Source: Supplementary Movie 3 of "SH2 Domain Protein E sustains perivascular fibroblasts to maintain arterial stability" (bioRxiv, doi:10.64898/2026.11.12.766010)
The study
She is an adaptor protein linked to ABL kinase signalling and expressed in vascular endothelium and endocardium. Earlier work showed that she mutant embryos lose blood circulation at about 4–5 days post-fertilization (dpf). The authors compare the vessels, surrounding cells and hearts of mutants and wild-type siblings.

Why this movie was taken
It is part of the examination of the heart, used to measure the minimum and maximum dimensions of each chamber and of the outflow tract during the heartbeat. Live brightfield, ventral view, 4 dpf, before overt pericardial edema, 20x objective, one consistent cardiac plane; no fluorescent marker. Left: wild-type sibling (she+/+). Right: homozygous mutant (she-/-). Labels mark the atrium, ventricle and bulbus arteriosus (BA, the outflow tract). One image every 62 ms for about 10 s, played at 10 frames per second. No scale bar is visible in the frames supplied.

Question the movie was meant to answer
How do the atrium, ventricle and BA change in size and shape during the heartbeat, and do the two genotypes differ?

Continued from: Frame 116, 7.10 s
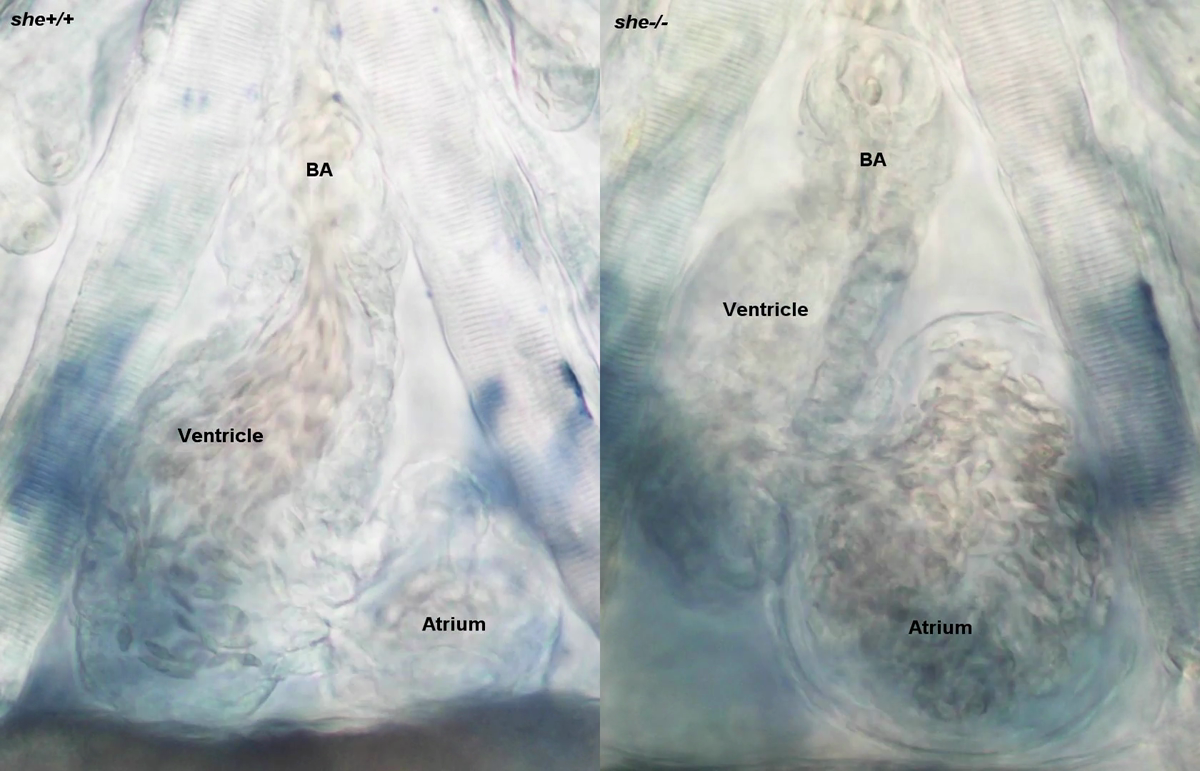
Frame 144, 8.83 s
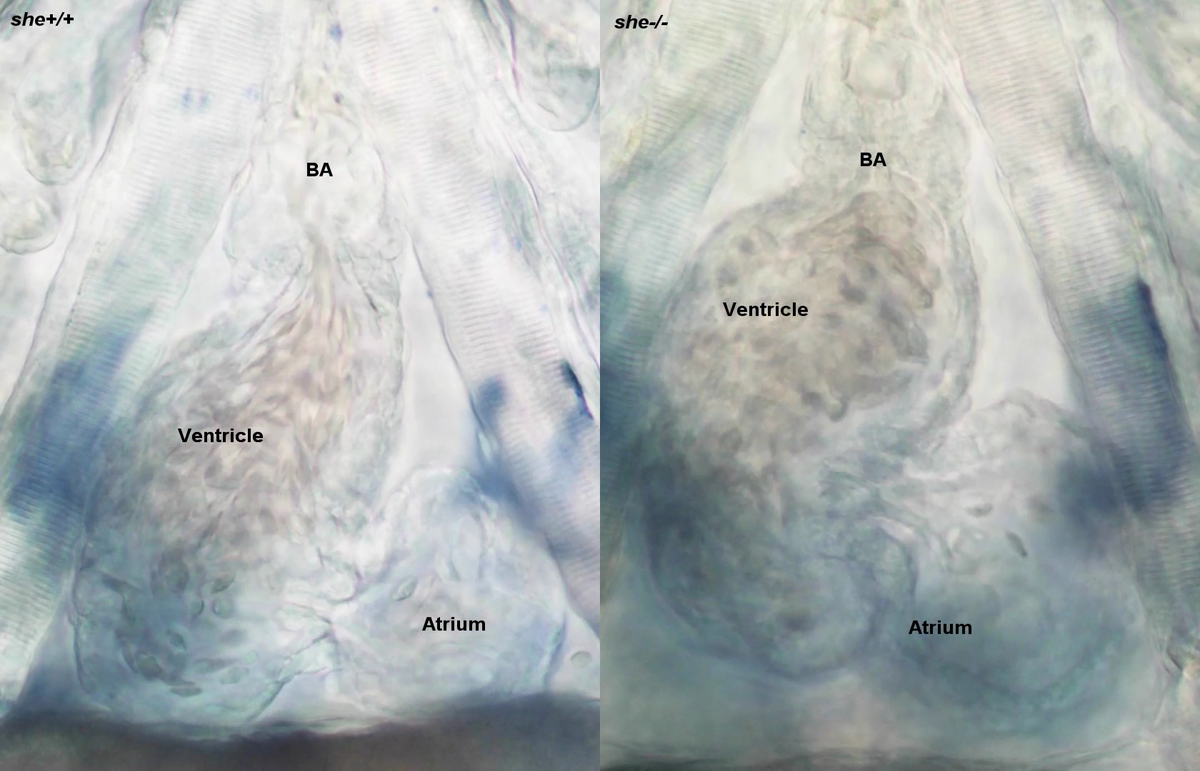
Both hearts keep the same ordered beat to nearly the end of the recording, with no progressive dilation or slowing, so the mutant's altered pumping is a steady state on this timescale. Since their beats coincided at 3.89 s, the mutant has completed about twelve beats to its sibling's eleven, again supporting cycles near 0.41 and 0.44 s.

The wild-type atrium refills steadily in this beat, gaining cells frame by frame from about 8.39 to 8.64 s as its ventricle ejects and relaxes. The mutant atrium differs mainly in how far it fills: it is still expanding from 8.46 to about 8.64 s, when it is far larger than its sibling's, before emptying across 8.77–8.83 s. Contraction of that large atrium again swells the ventricle into a broad, rounded chamber.

Mutant ejection again stretches the BA, which widens by nearly a third between 8.39 and 8.52 s as blood streams through the neck, and has recoiled with few cells by 8.83 s. The mutant therefore passes blood onward on each of these beats. Its enlarged atrium could reflect raised venous return, resistance beyond the BA or a subtle atrioventricular leak, and the frames do not choose between them.

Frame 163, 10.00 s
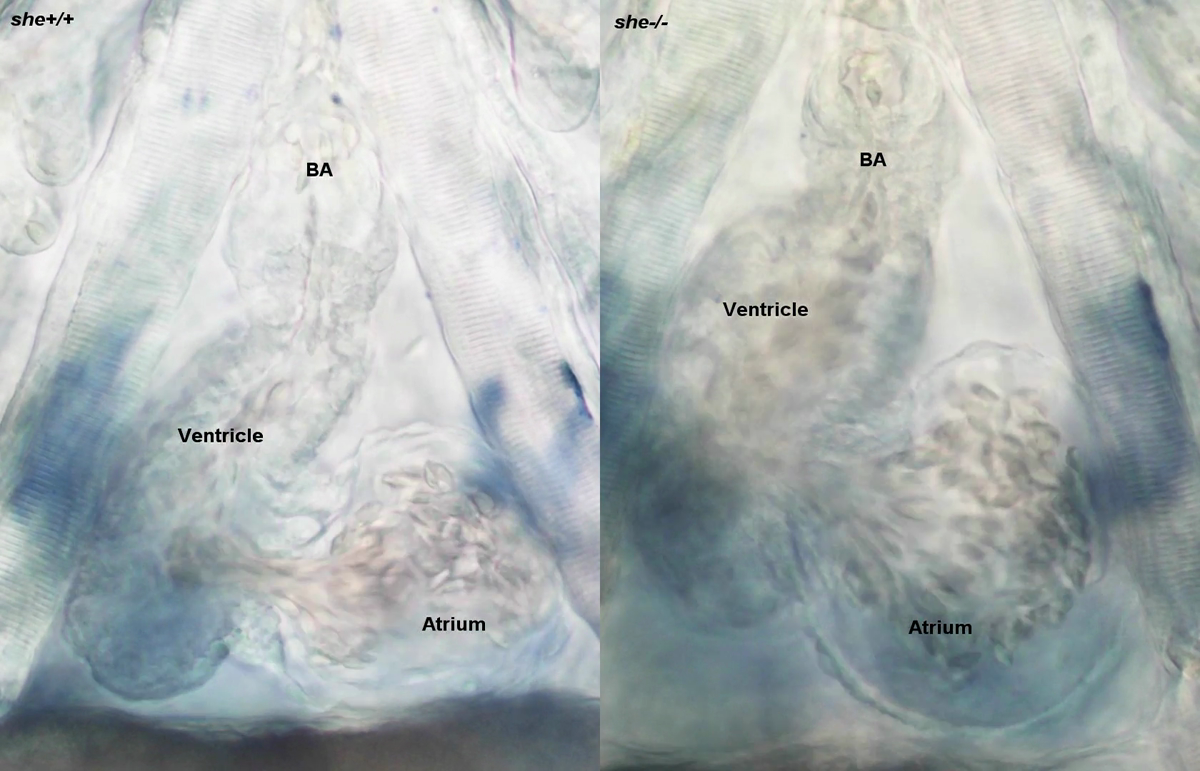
Both atria are starting another contraction as the recording ends, the mutant's with cells converging on the atrioventricular canal and the wild-type's with a jet through it, so ordered pumping has persisted for the full 10 s.

The two beats nearly coincide again, which allows a fairer test of refilling. The wild-type jet has already begun at 9.57 s, before the mutant atrium visibly empties, and both ventricles are full at 9.63 s. By 9.69 s both ventricles have lost a similar small share of their blood, yet the mutant atrium has regained nearly half of its blood signal and its sibling's only about a sixth. Earlier ejection therefore explains less of the mutant's fast refill than I suggested at 7.10 s. The cells gather away from the canal, favouring venous inflow, probably under raised pressure, though leakage remains possible.

At 9.75 s both ventricles fill their outflow chambers: the wild-type BA holds a broad blood column, and the mutant BA is stretched nearly 40% wider than at 9.63 s. An overfilled atrium together with a BA that distends strongly fits a heart loaded at both ends, perhaps by resistance farther downstream, but cause and effect stay open.

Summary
The zebrafish heart pumps in series: the atrium fills from the veins and contracts into the ventricle, which ejects through a narrow valved neck into the elastic BA. Both hearts kept this order for 10 s. The mutant atrium emptied within about one frame at 0.19 s and its ventricle ejected by 0.31 s. The wild-type atrium emptied between 0.25 and 0.31 s, and ejection followed by 0.43 s. The mutant beat every 0.41 s (about 146 per minute), its sibling every 0.445 s (about 135). The mutant atrium repeatedly filled to a large, erythrocyte-packed chamber (0.00, 7.10 s) yet cleared almost completely, so it contracts well. Each mutant ejection stretched the thick-walled BA, whose lumen widened by about 40% (0.31, 3.58, 9.75 s) and then recoiled over most of the remaining cycle. Neither heart dilated or slowed progressively. A heart overloaded at its inlet, with a strongly distending outlet, fits better than a restricted outlet; the source of the load is not shown.

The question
Partly answered. In both hearts the atrium and ventricle enlarge and shrink alternately, and the BA receives blood as the ventricle contracts. The mutant's full atrium covers roughly twice the area of its sibling's, the clearest difference, and its ventricle looks rounder in this plane. The mutant BA swings from a narrow lumen before ejection to a widely stretched one. The sibling's BA walls are faint; the one side that can be followed moves less, so greater mutant distension is likely but not fully measured here. It agrees with the authors' description of a distended mutant atrium and BA. Neither a narrowed outlet nor blood retained in the mutant ventricle is shown. Each genotype is represented by one animal, there is no scale bar, and 62 ms sampling gives only about seven images per beat. Orientation may differ between the two hearts.

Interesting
1. The mutant atrium begins refilling roughly 30–40 ms before its ventricle visibly empties, whereas the sibling's refills as its ventricle empties. The first cells gather away from the atrioventricular canal, so early inflow is probably venous. Backflow may add to it: another recording from this study (Supplementary Movie 4) is described as showing retrograde flow in mutants, but this one cannot resolve it. Confidence is moderate for the timing and low for the source. Fast light-sheet imaging of labelled erythrocytes would measure forward and reverse volumes.

2. The strong BA stretch could mean a more compliant wall or a higher pressure inside it. In normal zebrafish, elastin b, a likely major contributor to BA elasticity, rises in the BA from 3 to 4 dpf (PMC4735684). In she mutants the dorsal aorta is narrowed by 4 dpf (PMC10798624), which might raise the load downstream. Imaging BA elastin and smooth muscle, with pressure measurements, would separate these. Endothelial She rescues mutant edema and circulation (PMC10798624), so measuring BA stretch in rescued embryos would test the cell of origin.

3. The mutant beats about 8% faster. The difference is secure in this pair, but compensation and individual variation remain possible. Rates across many siblings, before and after chamber enlargement, would test it.

